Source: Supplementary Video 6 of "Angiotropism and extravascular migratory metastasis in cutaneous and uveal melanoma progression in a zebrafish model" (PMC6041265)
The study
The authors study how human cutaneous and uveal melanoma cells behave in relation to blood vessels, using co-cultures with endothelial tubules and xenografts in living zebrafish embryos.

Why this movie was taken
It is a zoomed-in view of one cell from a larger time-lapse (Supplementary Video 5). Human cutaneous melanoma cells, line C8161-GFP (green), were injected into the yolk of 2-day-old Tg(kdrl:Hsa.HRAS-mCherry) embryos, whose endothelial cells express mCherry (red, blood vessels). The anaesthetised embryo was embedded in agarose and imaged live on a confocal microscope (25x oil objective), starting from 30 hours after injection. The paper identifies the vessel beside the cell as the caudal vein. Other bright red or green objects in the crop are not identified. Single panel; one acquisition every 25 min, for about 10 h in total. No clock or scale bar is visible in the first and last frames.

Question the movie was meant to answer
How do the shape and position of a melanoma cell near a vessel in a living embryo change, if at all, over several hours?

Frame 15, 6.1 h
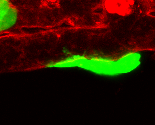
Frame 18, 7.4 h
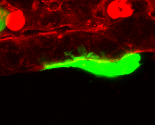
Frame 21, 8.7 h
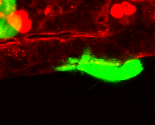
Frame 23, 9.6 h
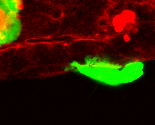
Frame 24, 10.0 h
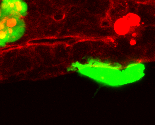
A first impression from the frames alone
The wall process withdraws while the plume over the vein thickens. Seen: after reaching its longest at about 7.4 h, the tapered process dims, narrows at a neck by 8.3 h and shortens, while the central plume becomes denser up to 8.7 h. Established: protrusions of one cell can compete for actin, membrane or polarity signals. Inference: the cell may be reallocating a limited resource from along-wall extension to wrapping, or contraction may push cytoplasm into the plume. This is a single episode. Earlier, at 6.1-7.4 h, both regions extended together, which argues against simple constant competition.

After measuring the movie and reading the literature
A melanoma arm withdraws as side protrusions grow
In one melanoma cell lying on a zebrafish tail vein, a long arm was pulled back over about two hours while outgrowths over the vein enlarged, but the outgrowths had begun earlier and the two did not trade off at other times, so competition for a shared resource is not shown.

What could not be tested comes first. The raw z-stack is unavailable, green is saturated, there is no actin or myosin label, and there is one cell and one event. The cause of the change is therefore untested.

The change itself is real. The embryo drifts about 41 pixels, so I stabilised the wide movie on the dorsal vessels. The left-hand process is longest at about 7.0-7.8 h (cell length 97-98 pixels), necks at 8.3-8.7 h and is a stub by 9.1 h (77 pixels). From frame 18 to 22 its area falls from 185 to 46 pixels while the plume rises from 107 to 295, peaking at 9.1 h. This reciprocity holds in 24 of 24 measurement choices. The authors' 3D surface of the same recording shows the process shrinking to a stub, and vessel brightness is nearly steady, so defocus or bleaching is unlikely but not excluded.

The proposed reallocation is not supported. In the first five hours the plume lost about 86% of its area while the process also declined; in 0 of 24 choices did the process gain. The plume then began to grow by about 6.5 h, before the process shortened, in 24 of 24 choices, so withdrawn material cannot have started it. Whole-film correlation is weak and changes sign with the region drawn; increments and lags show no relation.

Several results lean the other way. A median 69% of plume growth coincided with withdrawal, so material transfer or competition may contribute then. Rho over frames 13-24 is -0.67, and 5 of 24 settings beat a circular-shift null. In the one independent cell group, uveal cells in S9, one pair of protrusive regions rose together but two other pairs showed opposing slow trends; increments were uncorrelated throughout. The plume's late plateau depends on alignment.

Ordinary turnover of separate protrusions is the simplest reading. Front competition, documented in neutrophil-like cells, macrophages and endothelial cells, remains possible, and one event cannot separate them.

The paper shows this cell at 0, 4 and 8 h, with the neck already visible in Fig. 5D, and describes extending processes but not the withdrawal. The other figures opened (1, 4, 6, S4) do not show it. What remains new is a description of one retraction in one perivascular melanoma cell. A side caveat is that most of its apparent gliding in S5/S6 is embryo drift.

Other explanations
1) Front competition through polarity or tension, about 18%. For: plume leads; reciprocity 24 of 24; neutrophil-like cells show late commitment then retraction of the losing front. Against: one event, no lag or increment coupling, early joint decline. A late-onset competition is not excluded. Untested: signalling or tension.
2) Process cytoplasm pushed into the plume, about 10%. For: most plume growth is concurrent with withdrawal. Against: rise begins before it, and plume gain at frame 19 (+97 px) exceeds process loss (-22 px). Saturation prevents a volume balance.
3) Process leaves the imaged depth, or tissue rotates, about 7%. For: cell and vein shift about 5 px relative to the aorta late on. Against: the 3D surface shows a stub rather than a cut process. The raw stack is unavailable.
4) Local environment change or cell decline, about 5%; untestable.

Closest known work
Nearest mechanism: PMC10150694 (passages opened): HL60 neutrophil-like cells at channel forks; one front stalls late and commits to retraction while the other persists. Same: a losing front retracts while another persists. Differs: cell type, channel, many events, Cdc42/actin/myosin readouts.
PMC12757058 (passages opened): HUVEC and macrophages on networks; seesaw activity of competing arms. Differs: micropatterns, actin readout.
PMC6863396 (passages opened): cancer-cell rear retraction in 3D matrix through low membrane tension, caveolae and RhoA.
PMC6041265 (source; passages and figures opened): same cell, protrusions described, withdrawal not described.
PMC4822155 (passages opened): mouse-brain angiotropic melanoma, migration distance in sacrificed animals.
PMC4900667 (not opened; abstract only): membrane tension limits other fronts.
Left as new: only the description of one such withdrawal, overlapping with plume growth, in one perivascular melanoma cell in vivo.

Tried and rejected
Whole-film anticorrelation: sign depends on ROI; circular-shift null reached 0.00-0.04 in 5 of 24 settings, all aligned to the cell, and was not significant in the other 19. Lags 1-2 null. Aligning to the aorta alone makes the plume nearly vanish by frame 24, so its late plateau is alignment-dependent. Vein-edge tracking: near the process (x 140-177) edge shifts of up to 4 px with no process-specific response, so no wall response claimed. S7 point 11 length was contaminated by another object in the first pass. S1 opened as a same-line control: its C8161 cells touch or overlap one another and are only a few tens of pixels long, so I judged it by eye unsuitable for separating two protrusions of one cell and did not measure it.

